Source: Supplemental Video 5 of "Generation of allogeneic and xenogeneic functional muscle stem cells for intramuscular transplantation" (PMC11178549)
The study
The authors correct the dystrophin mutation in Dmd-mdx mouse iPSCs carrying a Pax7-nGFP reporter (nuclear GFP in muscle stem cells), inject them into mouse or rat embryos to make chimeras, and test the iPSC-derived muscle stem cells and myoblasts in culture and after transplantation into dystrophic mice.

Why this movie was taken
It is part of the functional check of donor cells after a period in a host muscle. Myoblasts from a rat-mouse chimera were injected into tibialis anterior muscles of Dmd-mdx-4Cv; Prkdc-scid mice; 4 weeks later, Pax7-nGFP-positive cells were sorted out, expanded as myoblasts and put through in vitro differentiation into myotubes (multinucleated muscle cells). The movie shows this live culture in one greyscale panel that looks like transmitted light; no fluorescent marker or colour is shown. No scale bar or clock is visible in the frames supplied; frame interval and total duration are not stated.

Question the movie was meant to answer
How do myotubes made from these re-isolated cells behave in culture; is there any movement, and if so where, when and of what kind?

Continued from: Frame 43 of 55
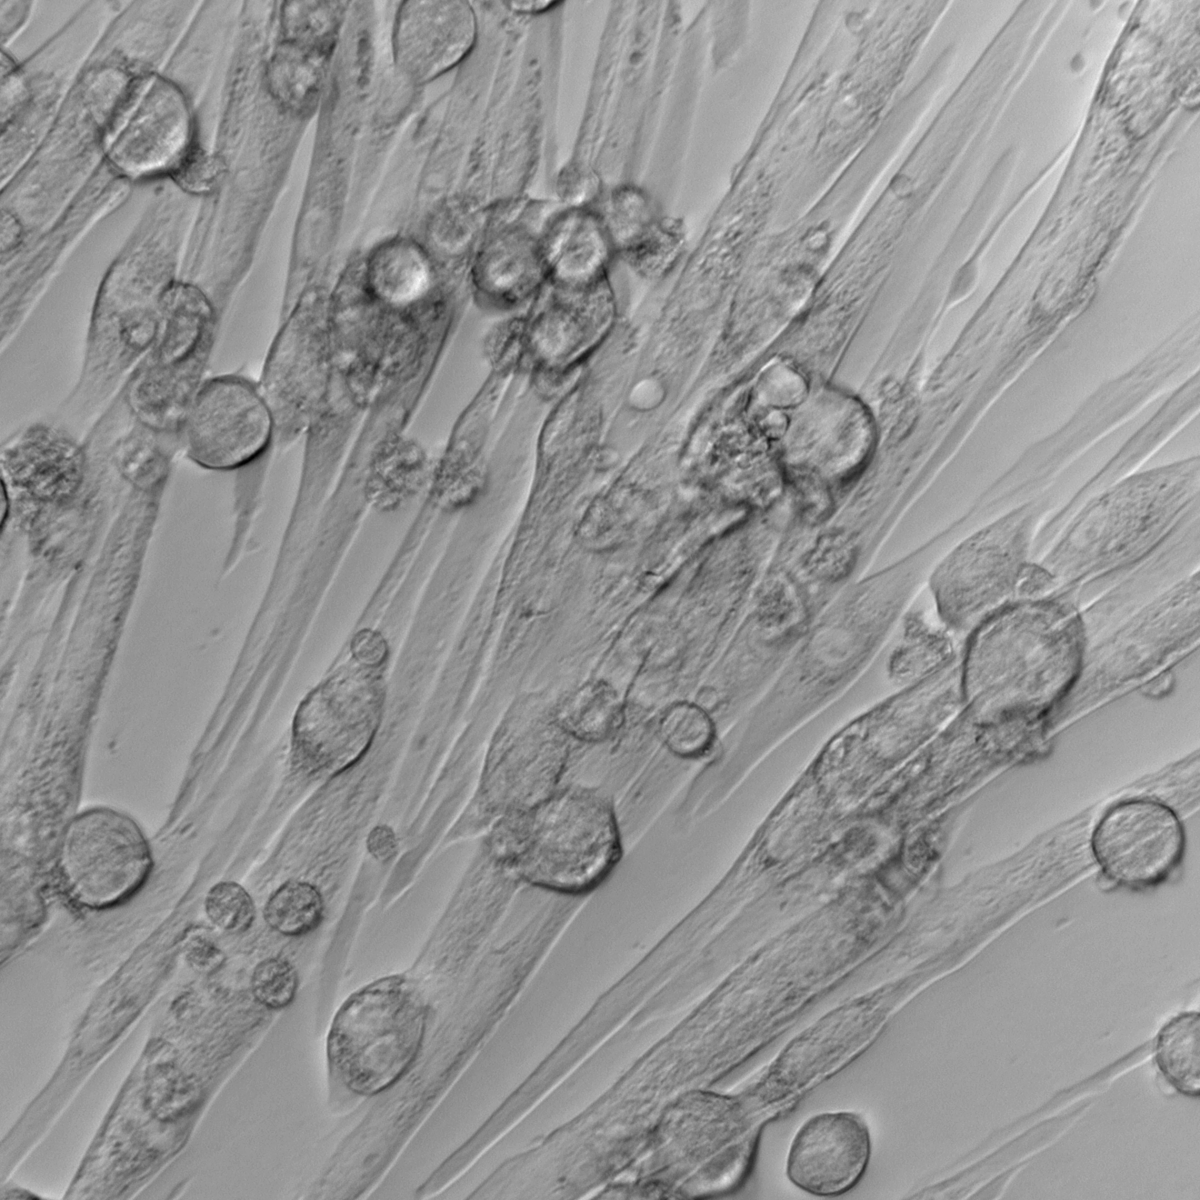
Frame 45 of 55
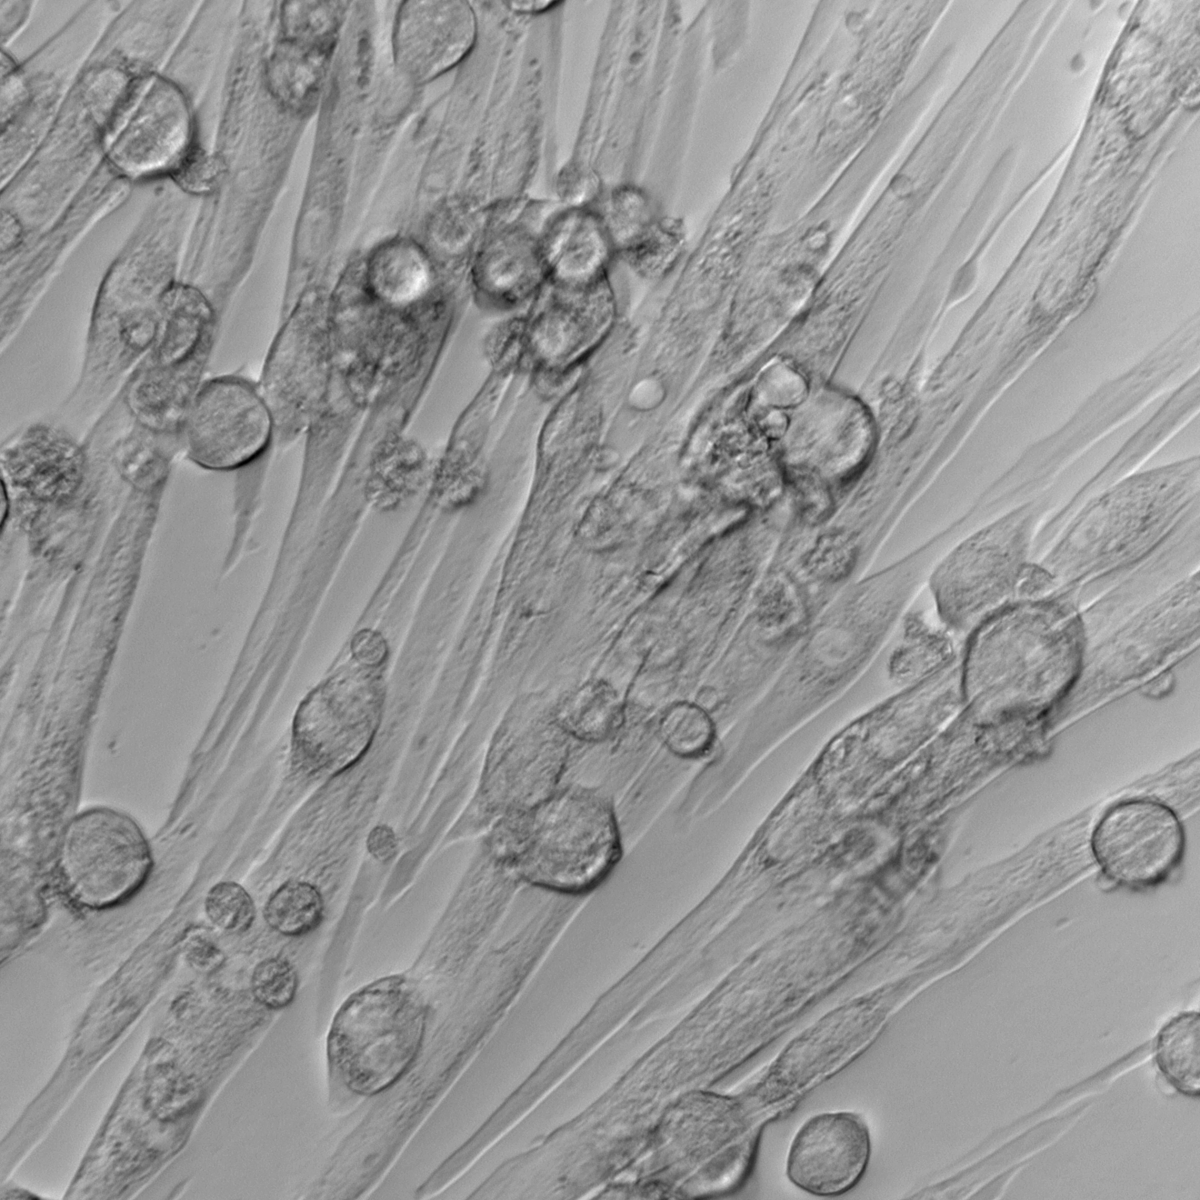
The central, debris-laden myotube makes its largest recorded stroke at frame 44 and is relaxed again at frame 45. Its crumpled material and strand stay sharp while displaced toward the large round body, so this exposure probably falls at the peak of shortening, when the tube is momentarily still. Sharpness alone therefore does not mean rest.

The broad neighbour is relaxed at frame 44 and twitches at frame 45, its granular patch displaced away from the biggest round body and softened, as if caught in motion. The third tube, beyond the round-cell cluster, shortens fully at frame 45 too. Beating continues without a pause in any of the three, and the tubes return to the same lengths, so there is no sign of fatigue, lasting contracture or loss of attachment.

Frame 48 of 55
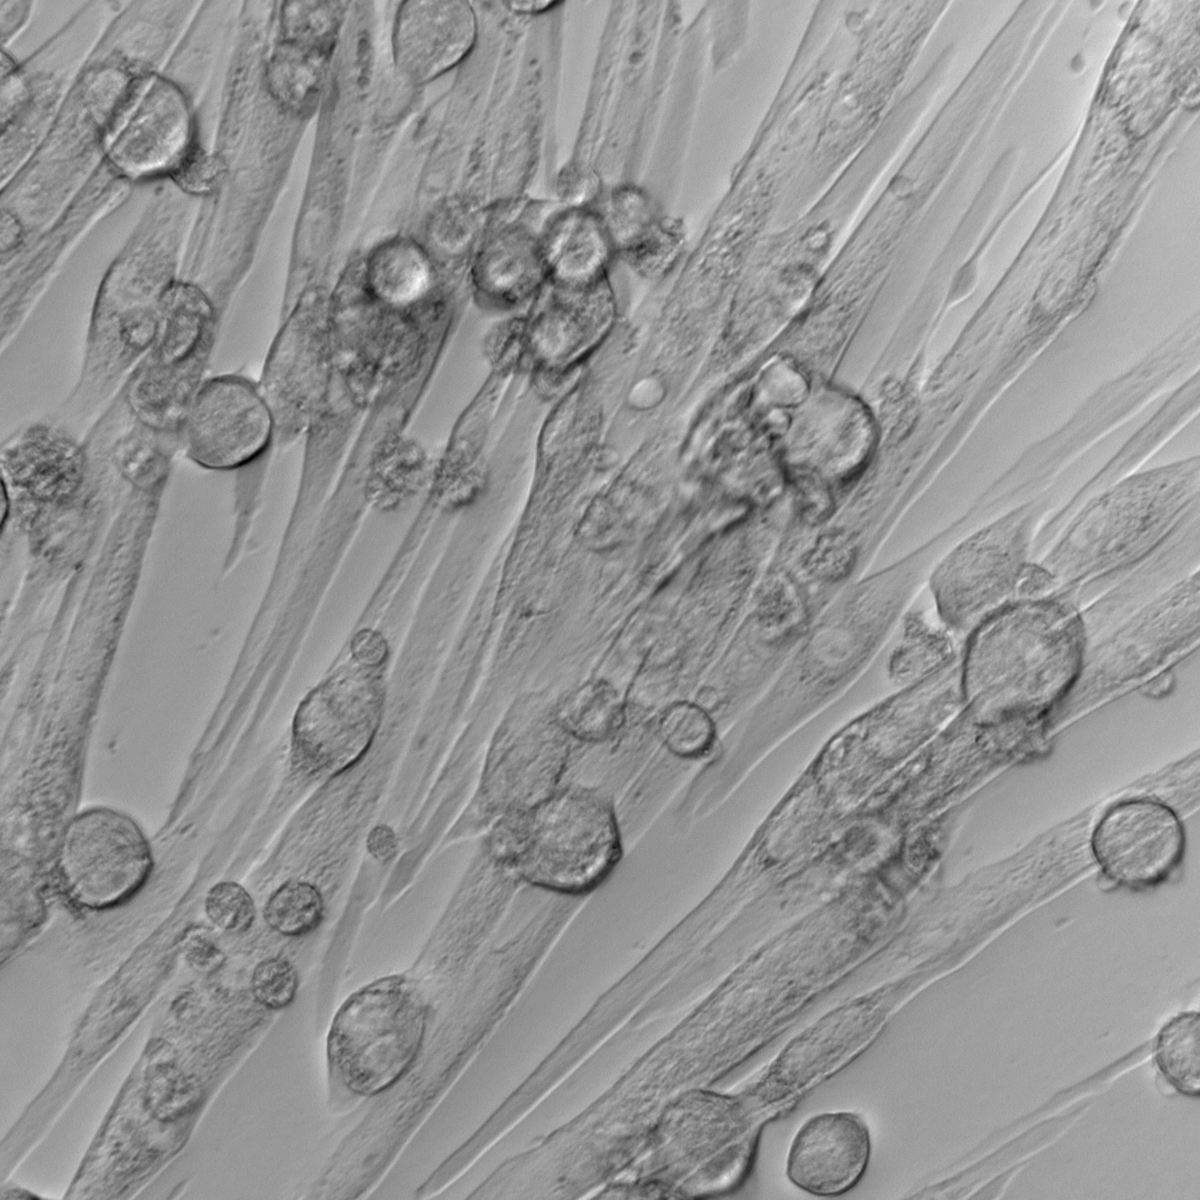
The central, debris-laden myotube keeps beating: shortened at frame 46, relaxed at frame 47, and shortening again at frame 48. At frame 46 it is well displaced toward the large round body; at frame 48 it is displaced less but more blurred, and the strand loses its kinked end, so this exposure probably catches the stroke under way. The large round body shifts slightly with both strokes and returns between them.

The broad neighbour recoils after frame 45 and is relaxed by frame 48, its granular patch sharp and back near the biggest round body. The third tube, beyond the round-cell cluster, shortens partly at frame 47, when the central tube is relaxed.

The central tube fires while the broad one rests, and the third tube fires between the central strokes. Independent pacing in each syncytium remains the simplest explanation.

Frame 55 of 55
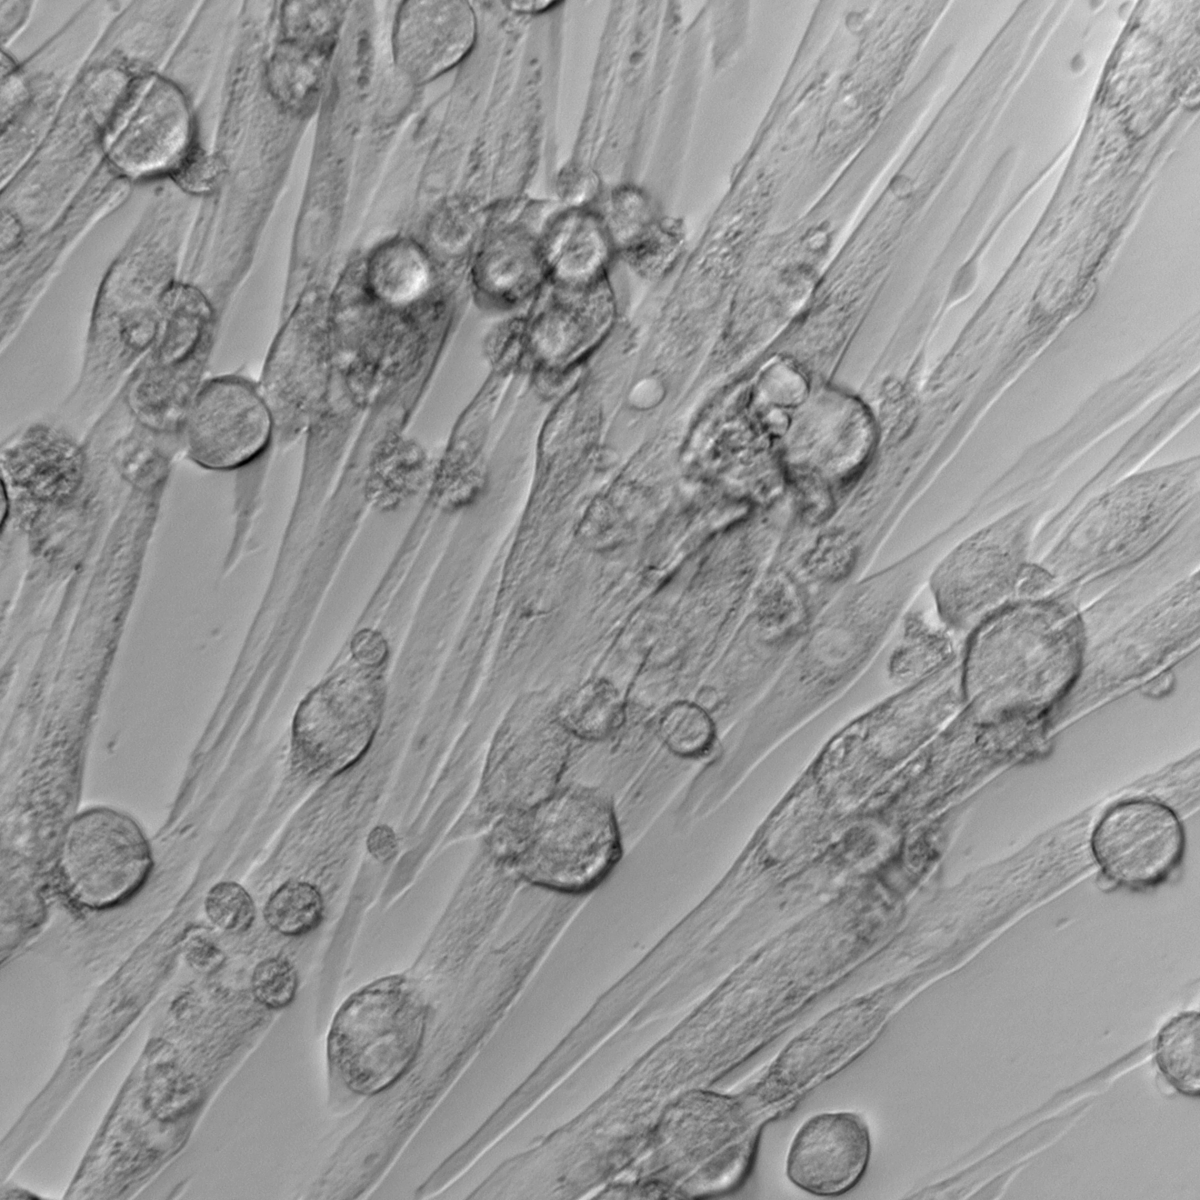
The myotubes go on beating to the end of the movie. The broad tube twitches strongly at frames 49 and 52, its granular patch pulled away from the biggest round body and back each time. The central, debris-laden tube is near rest at frames 49 and 50, shortens at frames 51, 53 and 55 and relaxes at frames 52 and 54. The last frame catches it shortened, not at rest. The third tube, beyond the round-cell cluster, shortens at frames 50, 52 and 55.

Across the movie three syncytia have contracted repeatedly and recoiled each time, at different intervals: roughly two frames for the central tube, two and a half for the third, and about four, shortening to about three and a half, for the broad one. The angular cell in the round-cell cluster has stayed silent since frame 20. This rhythm, with opposite movement on the two sides of the shortening segments, demonstrates contraction. It implies assembled sarcomeres and cyclic activation, although neither sarcomeres nor calcium can be seen, and it cannot show whether dystrophin correction changed it.

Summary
Pax7-lineage myoblasts had already formed long, attached tubes, consistent with fusion, by frame 1, and at least three of these tubes contract repeatedly from the first frames to the last. The central, debris-laden myotube shortens on about every other frame, drawing its crumpled material and strand toward the large round body by about 5% of that body's diameter; the tube stretch beyond the body closes in from the other side. The broad neighbour twitches about every four frames at first (frames 3, 7, 11, 15) and then about every three and a half (for example 22, 29, 32, 39, 42, 49, 52), its granular patch pulled away from its biggest round body while the tube farther along moves the opposite way. A third tube, beyond the round-cell cluster, shortens about every two and a half frames. An angular cell in that cluster jerked only at frames 3, 11 and 20. Each stroke is followed by full recoil, and no tube retracted or detached. In muscle generally, calcium pulses drive sarcomere shortening and reuptake allows recoil; neither calcium nor sarcomeres are visible here. Blurring of the active tubes is mostly movement during the exposure. Frame interval is unknown, so times are frame numbers only.

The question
The movie answers that myotubes from the re-isolated cells contract spontaneously, repeatedly and reversibly. Movement is along the tube axis, in segments of three tubes, present throughout, and different in timing in each. Opposite movement on the two sides of a shortening segment, the same direction and return point on each beat, and still neighbouring cells exclude stage drift and make rocking debris untenable as the cause. Strokes are small, around 2% of the length between the oppositely moving stretches of the central and broad tubes, probably because adhesions and less active segments restrain them. Most other tubes stay still. The companion movies of cultures from Pax7-nGFP mice and from chimeras show contracting myotubes too, so contraction is retained after four weeks in a dystrophic host muscle. Pax7-induced progenitors from human pluripotent cells likewise form spontaneously contracting myotubes with spontaneous calcium transients [PMC5760720], whereas C2C12 myotubes hardly contract robustly without stimulation [PMC4650824]. True beat rate in time, the trigger, and any effect of dystrophin correction cannot be judged: the beats are close to the sampling limit and there is no uncorrected control.

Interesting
First, neighbouring tubes keep different rhythms, with almost no correlation between them; coincidences such as frames 35 and 42 are what independent beats produce. Confident that they are not paced together, less so of the exact intervals, since the central tube's beat sits near the sampling limit and could be aliased. Faster imaging would fix the rates; tetrodotoxin and nifedipine would show whether action potentials or L-type channels drive them.

Second, shortening is segmental. Displacement is largest in one stretch of each tube and fades toward the ends, and in the third tube two stretches pull apart together while a third moves about half a frame out of step. Patchy sarcomere assembly, a travelling calcium wave or uneven adhesion could each cause this. Sure of the pattern, unsure of the cause; fast calcium imaging followed by α-actinin staining of the same tubes would test it.

Third, the angular cell's three jerks stop after frame 20 and the broad tube's interval shortens, so pacing is not fixed. This could be spontaneous drift in excitability or a response to illumination; longer recordings at varied light dose would separate them. Smooth round bodies on the active tubes ride along slightly, which shows they are attached, but not whether they are unfused cells, blebs or retracted ends.

